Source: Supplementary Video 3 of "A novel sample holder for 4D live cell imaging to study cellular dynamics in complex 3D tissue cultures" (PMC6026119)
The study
The authors 3D-print a holder that hangs a permeable membrane insert (3 µm pores) just above a glass-bottom dish, so that a living human lung co-culture can be filmed by confocal microscopy. The model has A549 epithelial cells with monocyte-derived macrophages (MDM) on the upper (apical) side and monocyte-derived dendritic cells (MDDC) on the lower (basal) side.

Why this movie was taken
To follow the two immune cell types relative to each other in the live model. Red: MDM (Vybrant DiD). Green: MDDC (Vybrant DiI). The caption lists no colour for epithelial cells here. Shapes are rendered surfaces (Imaris) from z-stacks with 2 µm slices, 20X objective, one stack every 20 min; video 29 frames/s. A clock and a 20 µm scale bar are printed. Single view; the first frame shows many cells, the last a closer view of one red and one green object. Whether the clock runs continuously between them is unsure. No particles are mentioned for this movie.

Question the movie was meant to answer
How do the MDDC and MDM behave relative to each other over time, in shape and position?

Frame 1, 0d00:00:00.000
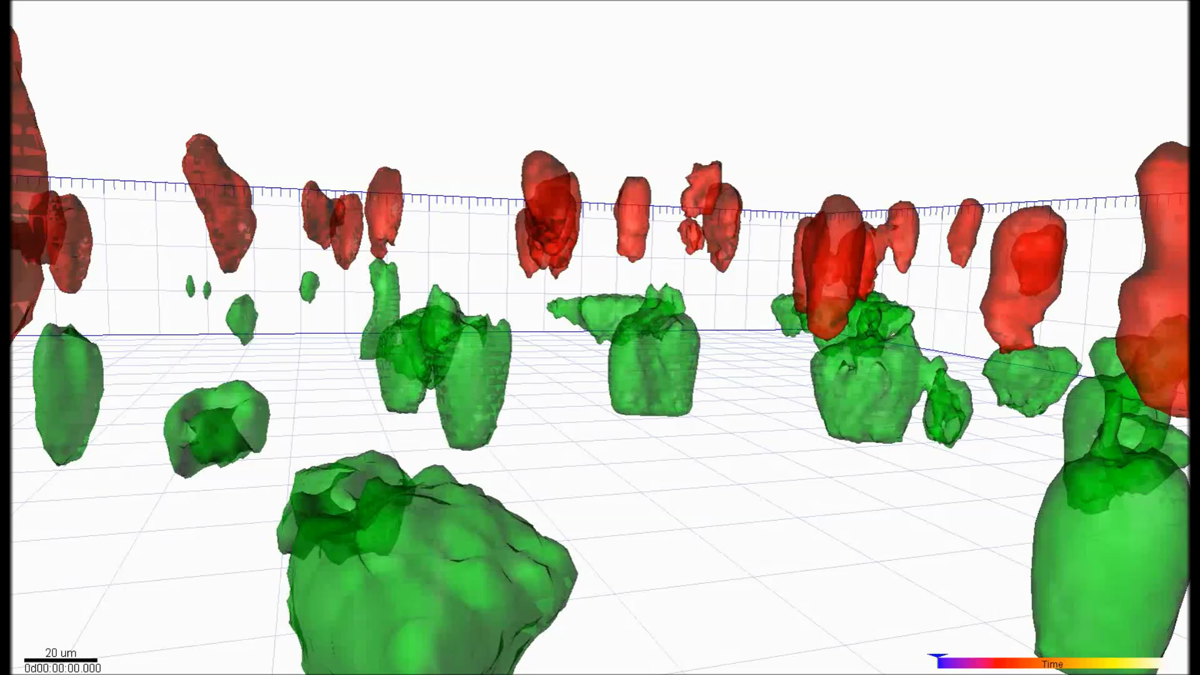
This living model rebuilds the airway's immune barrier. An A549 epithelial layer lies on a porous membrane, with macrophages (MDM) on its air-facing side and dendritic cells (MDDC) beneath. In the lung, macrophages patrol the surface and engulf what lands there, while dendritic cells sample antigen and carry it to T cells. In a similar A549 co-culture, dendritic cells pushed actin-rich processes up through 3 µm pores (PMC5099832), whereas a whole cell would have to squeeze its nucleus through. The movie asks whether the two populations change shape, migrate or approach each other.

At the start they keep their seeded sides: DiD-labelled macrophages form an upper tier and DiI-labelled dendritic cells a lower one. The epithelium is not drawn here; in a companion movie of this model it fills much of the macrophage tier's height and reaches down to the dendritic cells, so macrophages probably sit among the epithelial cells rather than well above them. Most macrophages are smooth and compact, some clustered, while many dendritic cells are larger in outline, ruffled or lobed, which probably reflects membrane folds and short processes. Vertical elongation and the hollow, cup-like bodies may owe much to axial blur and surface thresholding. The smallest DiI pieces could be cell fragments or parts of thin processes. A few macrophages seem to meet dendritic cells below, but perspective overlap cannot establish contact, and one time point cannot show movement.

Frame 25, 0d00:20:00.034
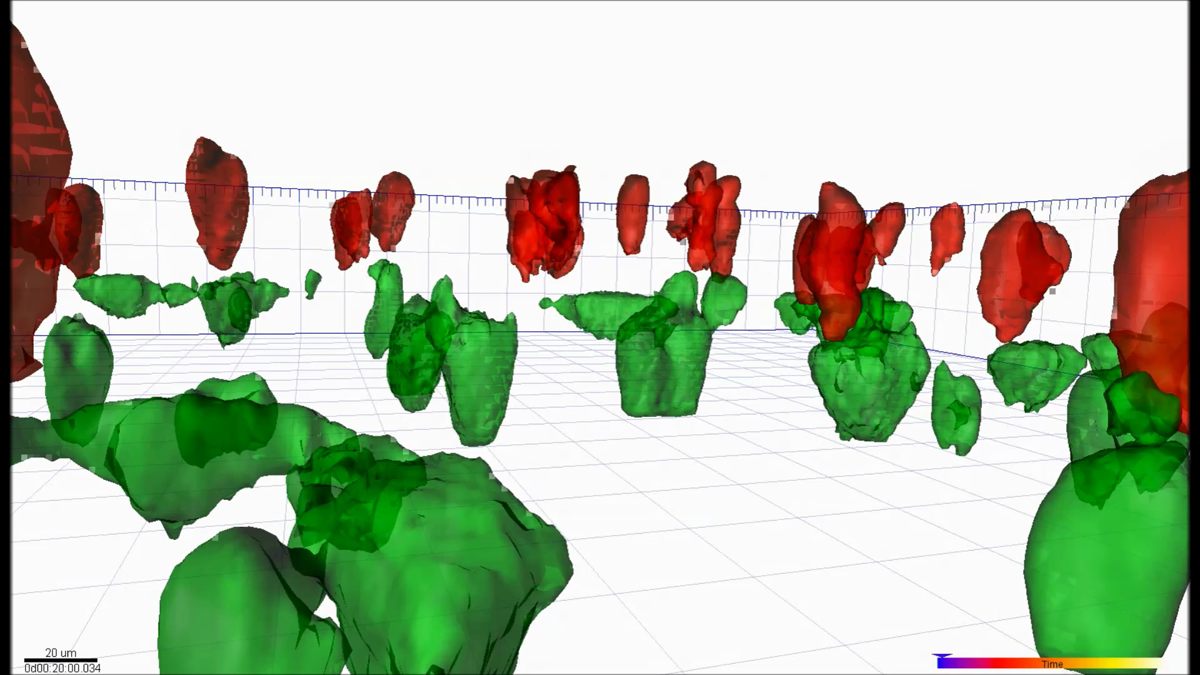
Over these 20 minutes the dendritic cells and macrophages reshape while staying on their own sides, and no cell body visibly crosses between tiers. In the middle of the back row they also draw closer. A broad, two-column dendritic cell turns its low, ruffled top into a tall lobe, and a rounded dendritic body appears beside that lobe. The macrophages above extend a few micrometres lower until one tip overlaps the rounded body. Extension from both sides would suit processes seeking each other across the epithelium, although contact cannot be judged from one view.

In the near field, a dendritic body with long lateral arms now spans the space in front of the persistent cup-shaped cell, and a rounded cell appears beside the large ruffled one. Migrating dendritic cells in other systems cover several micrometres per minute, so arrival by crawling along the membrane's underside is possible. But the distant specks have simultaneously become a beaded chain, so dim, flattened cells crossing the rendering threshold, or a focus shift, could explain part of this. The chain favours the specks having been parts of larger cells or processes over debris.

Other macrophages mainly remodel locally, probably through actin-driven protrusion and retraction. Two lower tips that seemed to meet dendritic cells now stand clear, so any contact there was brief or only apparent.

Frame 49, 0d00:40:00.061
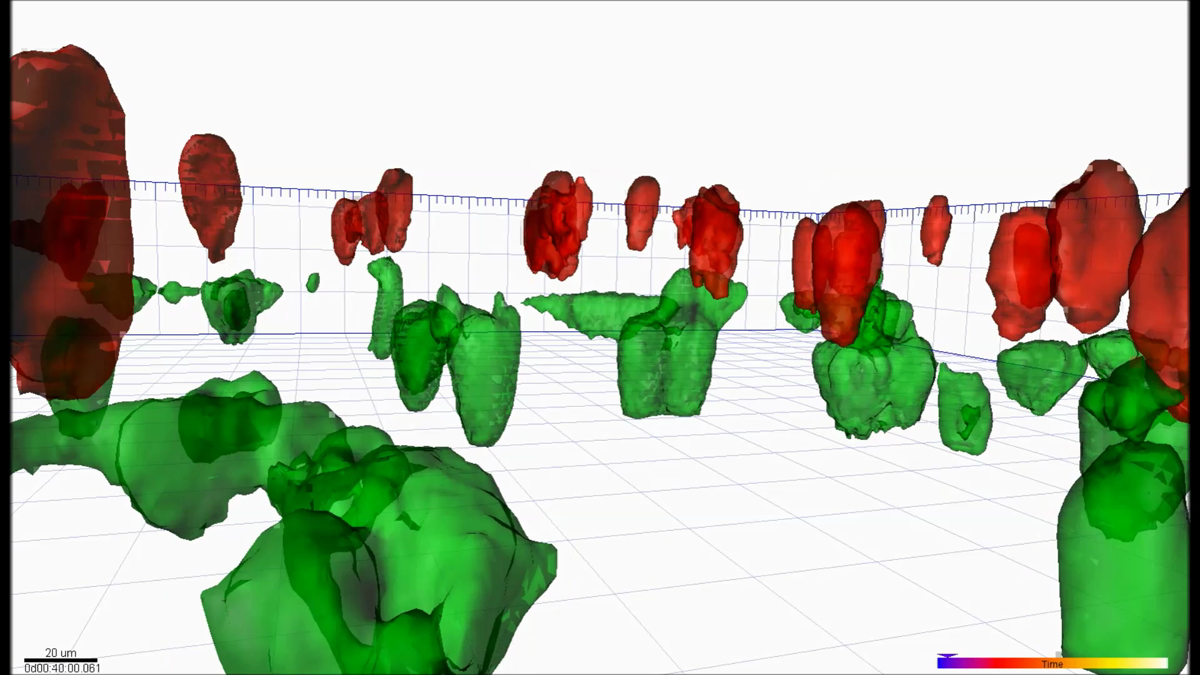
The middle macrophage and the two-column dendritic cell now overlap, the closest meeting of the two populations so far. The macrophage cluster has drawn into one main body whose lower end forks into two short prongs. Below, the dendritic cell's tall lobe and the formerly separate rounded body are joined by a bridge, and the prongs reach down between them by roughly 6 to 10 µm. A macrophage probing down while dendritic processes reach up would give this arrangement, though blur and overlap in depth could add to it. The joined lobes may be two cells rendered as one surface.

Elsewhere the macrophages are the more mobile population, probably crawling and remodelling over the apical surface, while most dendritic cells hold their places below. One macrophage at the left edge extends well into view, and at the right a separate large macrophage now stands beside one that was already there. It could have crawled in or pulled away from the edge cell, and 20 minutes between stacks cannot decide which. Closeness to the viewer also exaggerates these shifts. One lone macrophage narrows to a short lower tip that does not reach the dendritic tier.

In the near field, the rounded dendritic cell no longer stands apart from its large ruffled neighbour. They have probably pressed together closely enough to be rendered as one surface; cell fusion need not be involved. The armed body and beaded chain both persist, which makes a passing focus shift less likely. No cell body visibly crosses tiers.

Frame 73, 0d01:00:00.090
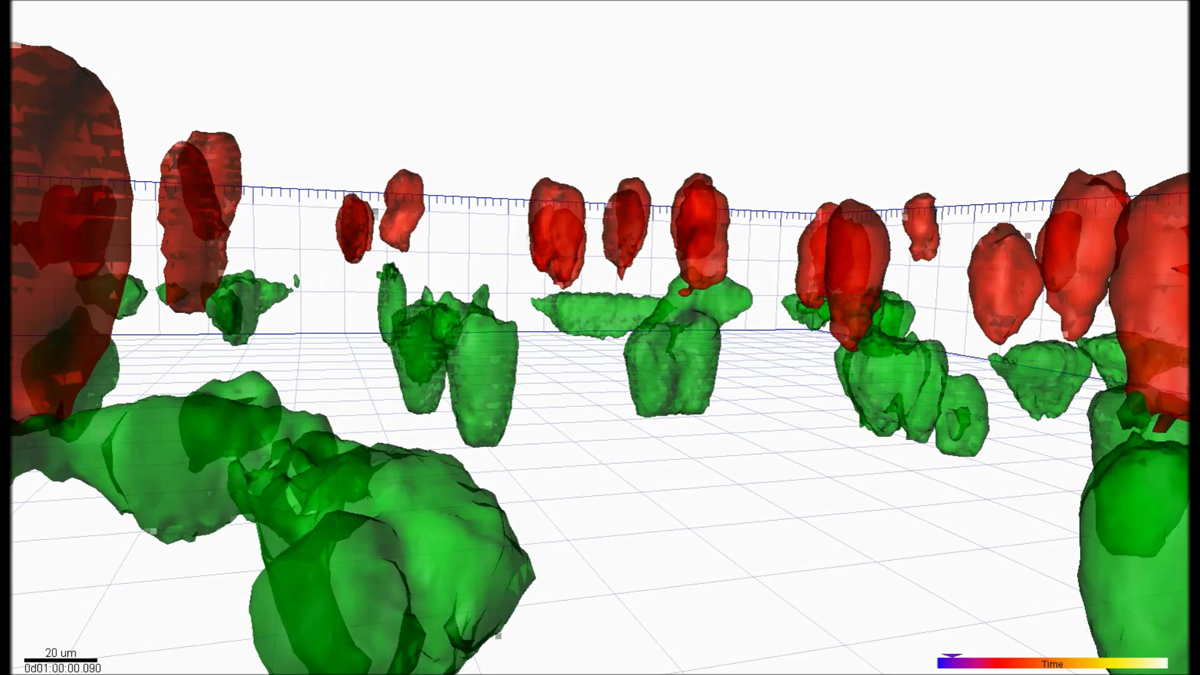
The middle macrophage still overlaps the two-column dendritic cell, so this association has lasted for at least two successive stacks. Its end has changed shape, however: the fork has given way to a blunt base with a small hook over the taller dendritic lobe. The two lobes stay joined. Continued remodelling at the meeting place would suit active probing, although contact remains unproven.

Elsewhere the macrophages remodel mostly towards compact, separate bodies. A group of three lobes at the back resolves into two distinct cells, and two lobed clusters in the middle become smooth ovals, as expected if protrusions retract or neighbours crawl apart. Beside the formerly lone macrophage on the left, a second, elongated one appears. It may have migrated in, divided from its neighbour or brightened past the rendering threshold; the 20-minute gap hides which. Its lower end and those of the two edge cells also overlap dendritic cells in this view, and no body visibly changes sides.

The dendritic cells mostly hold their places while adjusting their edges. The large folded cell draws in one side, and a small cup-shaped cell now abuts its ruffled neighbour. The beaded chain is partly hidden behind the new macrophage, so its loss cannot be claimed.

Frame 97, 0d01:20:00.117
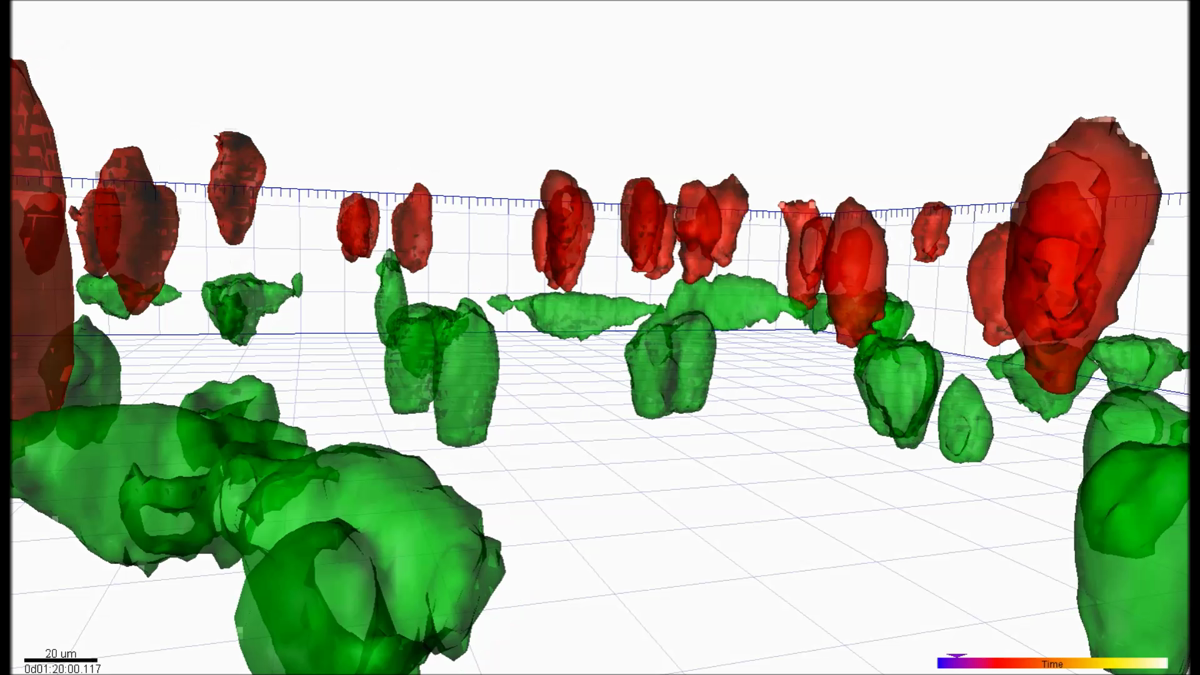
The middle pair is coming apart: the macrophage's end, which overlapped the dendritic lobes broadly at 1 h, now only grazes the top of one. Meanwhile the other lobe of that dendritic cell stretches sideways into a long process, probably spreading along the membrane. The association therefore loosened within 20 minutes as both partners changed shape.

The macrophages keep rearranging across the apical surface. On the left, the overlapping macrophage pair separates: one cell now stands alone with its lower tip clear of the dendritic cell below, while the elongated newcomer has probably crawled toward a smaller macrophage. The left-edge macrophage withdraws largely out of view, and the right-edge one probably moves inward, now overlapping its neighbours and a dendritic cell beneath. These partner changes within 20 minutes suggest transient associations, although contact remains unproven. The middle macrophages become lobed again, so their earlier compaction was part of cycling protrusion and retraction rather than lasting rounding.

At the back, a second dendritic cell also stretches sideways and ends in a beaded tip. The folded cell on the right contracts and its cup-shaped neighbour stands free, so that apparent contact was not maintained. No cell body visibly changes tiers.

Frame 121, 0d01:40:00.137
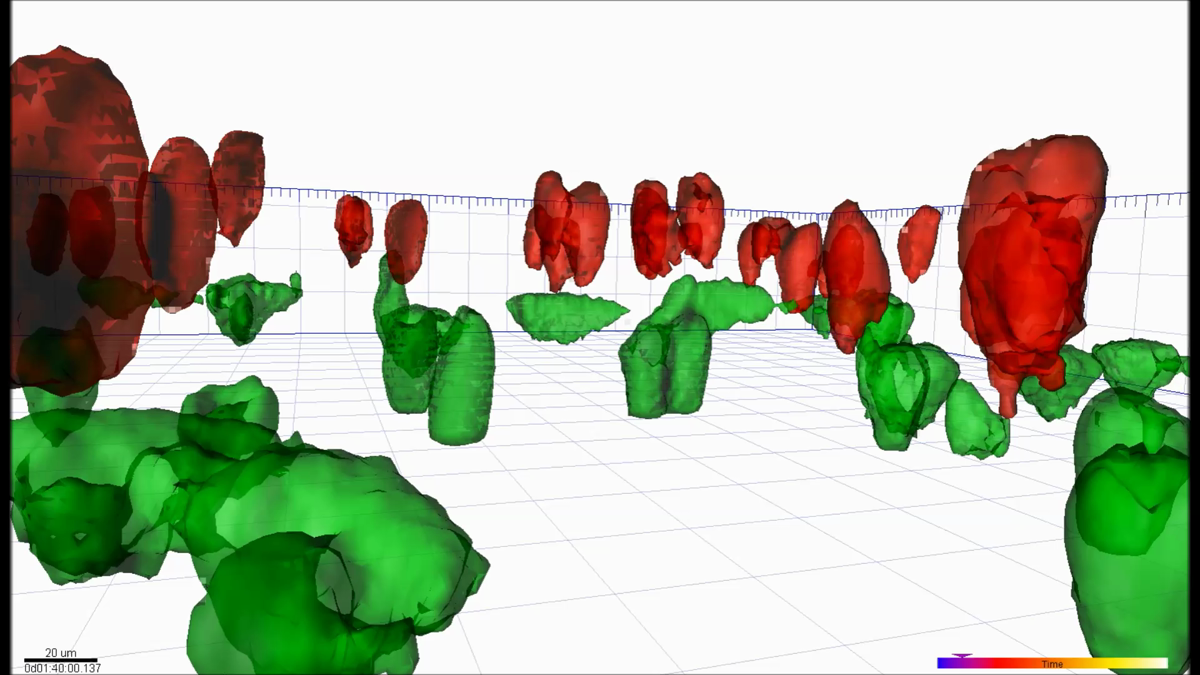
The middle macrophage now stands clear of the two-column dendritic cell by a small gap, so their overlap, broad at 40 min and 1 h, has ended. The dendritic cell keeps its bare upright lobe and its long sideways process, and the tips of other macrophages overlap the process's far end. Such a sequence would suit a dendritic cell offering its surface to one macrophage after another, though exchange is not shown.

The macrophages continue to form and dissolve brief associations, and the right-hand group now sends narrow processes down toward the dendritic tier. Its bodies draw into one mass, with a thin stalk ending beside the small dendritic cell that stood free before. That dendritic cell has broadened toward the stalk and again abuts its folded neighbour. Macrophage probing and dendritic-cell spreading could bring the two types together here, but perspective leaves contact unproven, and the stalk could also be a trailing tail.

On the left, the edge macrophage moves well back into view, so its withdrawal was temporary. The elongated newcomer leaves its smaller partner, smooths into an oval and now stands beside the formerly lone macrophage, so that pairing lasted no more than about one interval. At the back, the other sideways-stretched dendritic cell shortens and loses its beaded tip, probably by retraction, though thin parts may have dimmed below the rendering threshold. No cell body visibly changes tiers.

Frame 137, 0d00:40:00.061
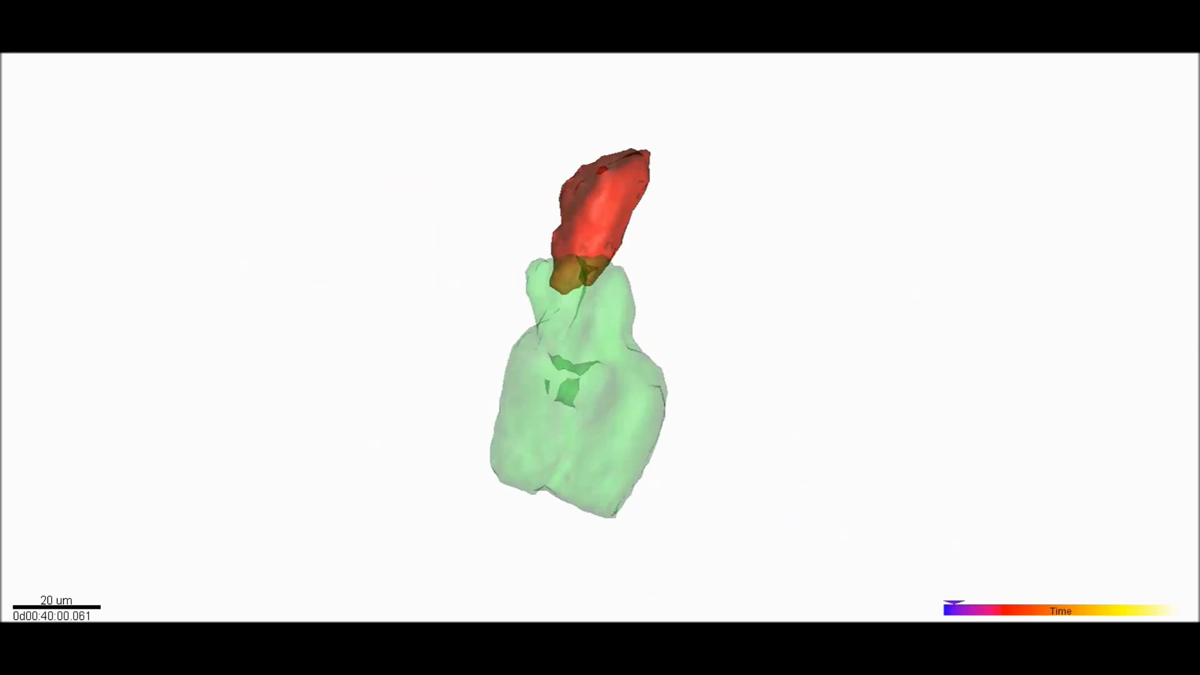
The clock has gone back to 40 min and only one macrophage and one dendritic cell are displayed, so this is a new sequence showing a selected pair. The missing neighbours did not migrate away. The pair is almost certainly the middle one of the overview, now seen from another side: the dendritic object again has a broad lower body, small dark pits near its shoulder and two joined upper lobes, with a macrophage ending between them. The moment is therefore chosen from the stretch when the two overlapped.

The pair poses the contact question directly. The macrophage is elongated, and its narrower end overlaps two upward lobes of the much larger dendritic cell, which seem to cradle it. This arrangement would suit a dendritic cell reaching toward the apical side while the macrophage probes down, perhaps to exchange signals or captured material. Overlap through a translucent surface could still be one cell lying behind the other.

The dendritic cell's neck measures roughly 20 µm across, far wider than a 3 µm pore. It cannot be a single process through one pore; blur may have merged several processes, or the neck may lie below the membrane. The broad body could also be more than one cell, and one upper lobe was indeed a nearly separate body 20 minutes earlier. No movement can be judged yet.

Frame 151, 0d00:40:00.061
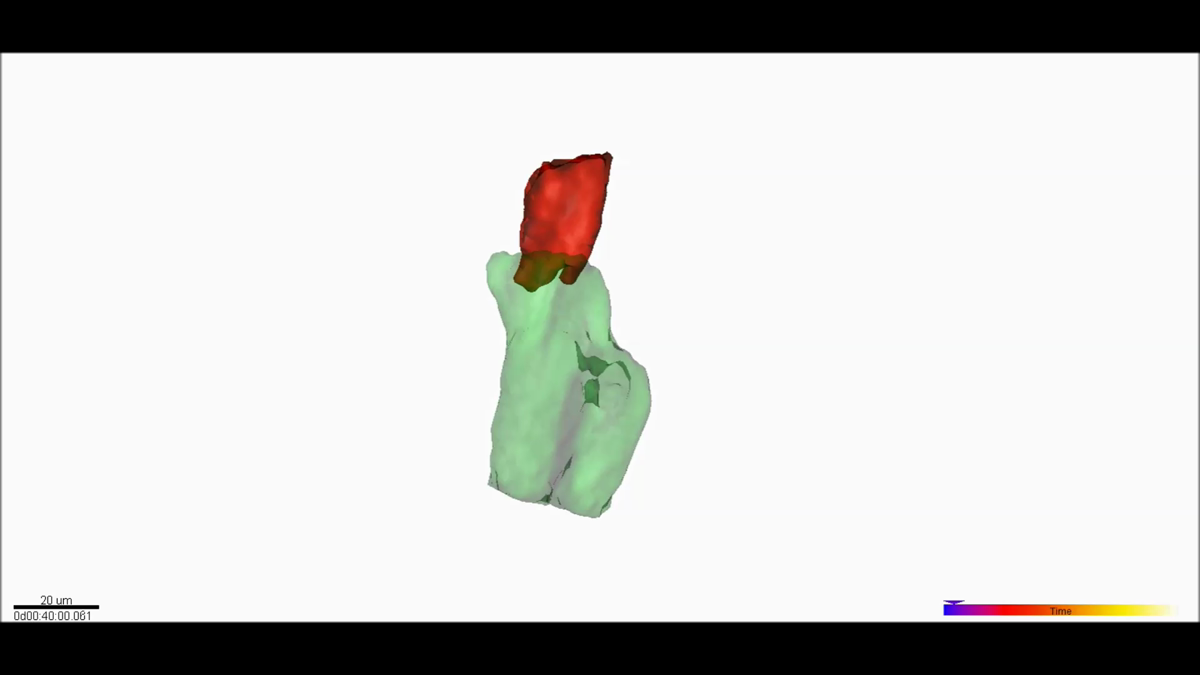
The pair is held at one moment: the clock stays at 40 min while the view turns around it, so the apparent narrowing and folding are not cell movement.

The macrophage's lower end, now clearly split into two short prongs, stays between the dendritic cell's upper lobes with little relative shift. Two cells far apart in depth should slide past one another as the view turns, so this strengthens the case that they lie close together. The prongs could be macrophage protrusions probing the dendritic surface, but axial blur could create several micrometres of overlap, and membrane contact remains unproven.

The dendritic body shows a deep groove between two upright columns, one running almost straight up into a lobe. It may be one folded cell or two closely apposed cells. The neck I described earlier depends partly on viewing angle, which weakens its reading as a distinct process reaching upward.

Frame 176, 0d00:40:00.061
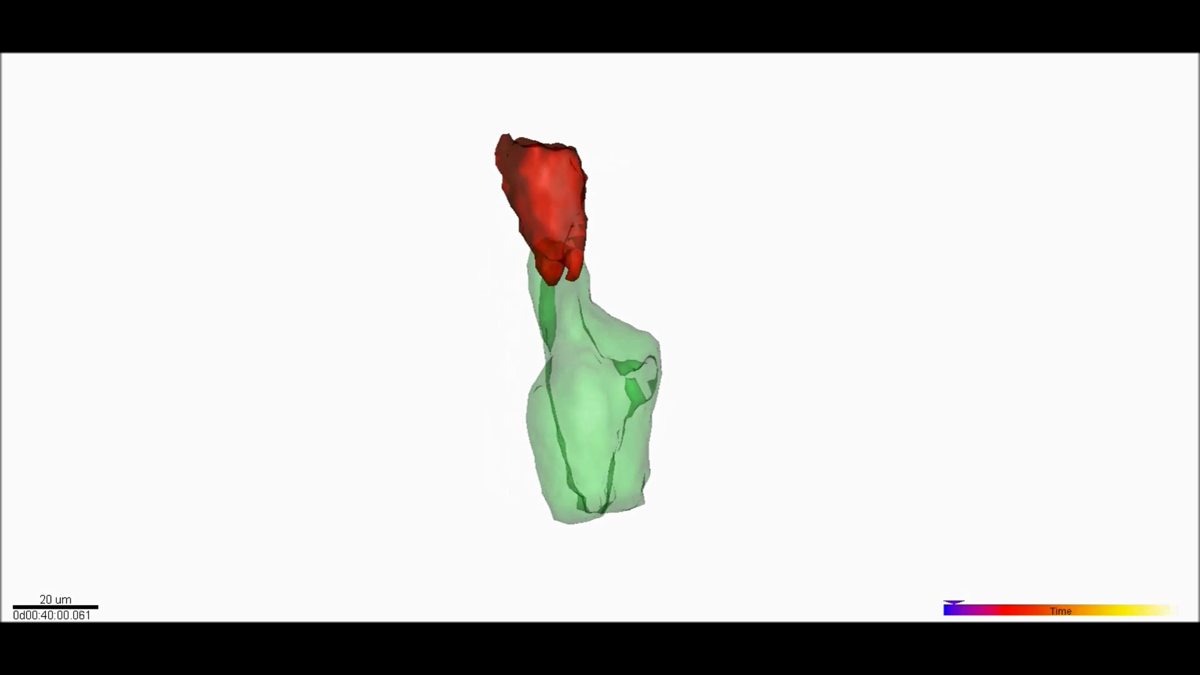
The pair is still held at 40 min while the view turns, so neither cell has moved, but the new side helps show how they fit together. The macrophage's two prongs remain at the top of the dendritic cell, within its outline, through a turn of more than 110 degrees, further support for real proximity. They were first seen through the dendritic surface and now appear in front of it. This change comes over the whole overlap at once between neighbouring views, as when translucent surfaces swap drawing order, so it does not reveal which lies nearer. Whether the macrophage rests against one face of the dendritic cell's upper part or between its lobes is still open, and touching membranes cannot be resolved.

The dendritic cell's upper part now looks like a narrow, flattened extension, roughly half as wide as from the previous side. This partly restores the idea of an upward process, although at about 14 µm it is still too thick for one pore. The whole dendritic object stands about 60 µm tall, unusually large for one such cell, so axial stretching or several merged cells are likely.

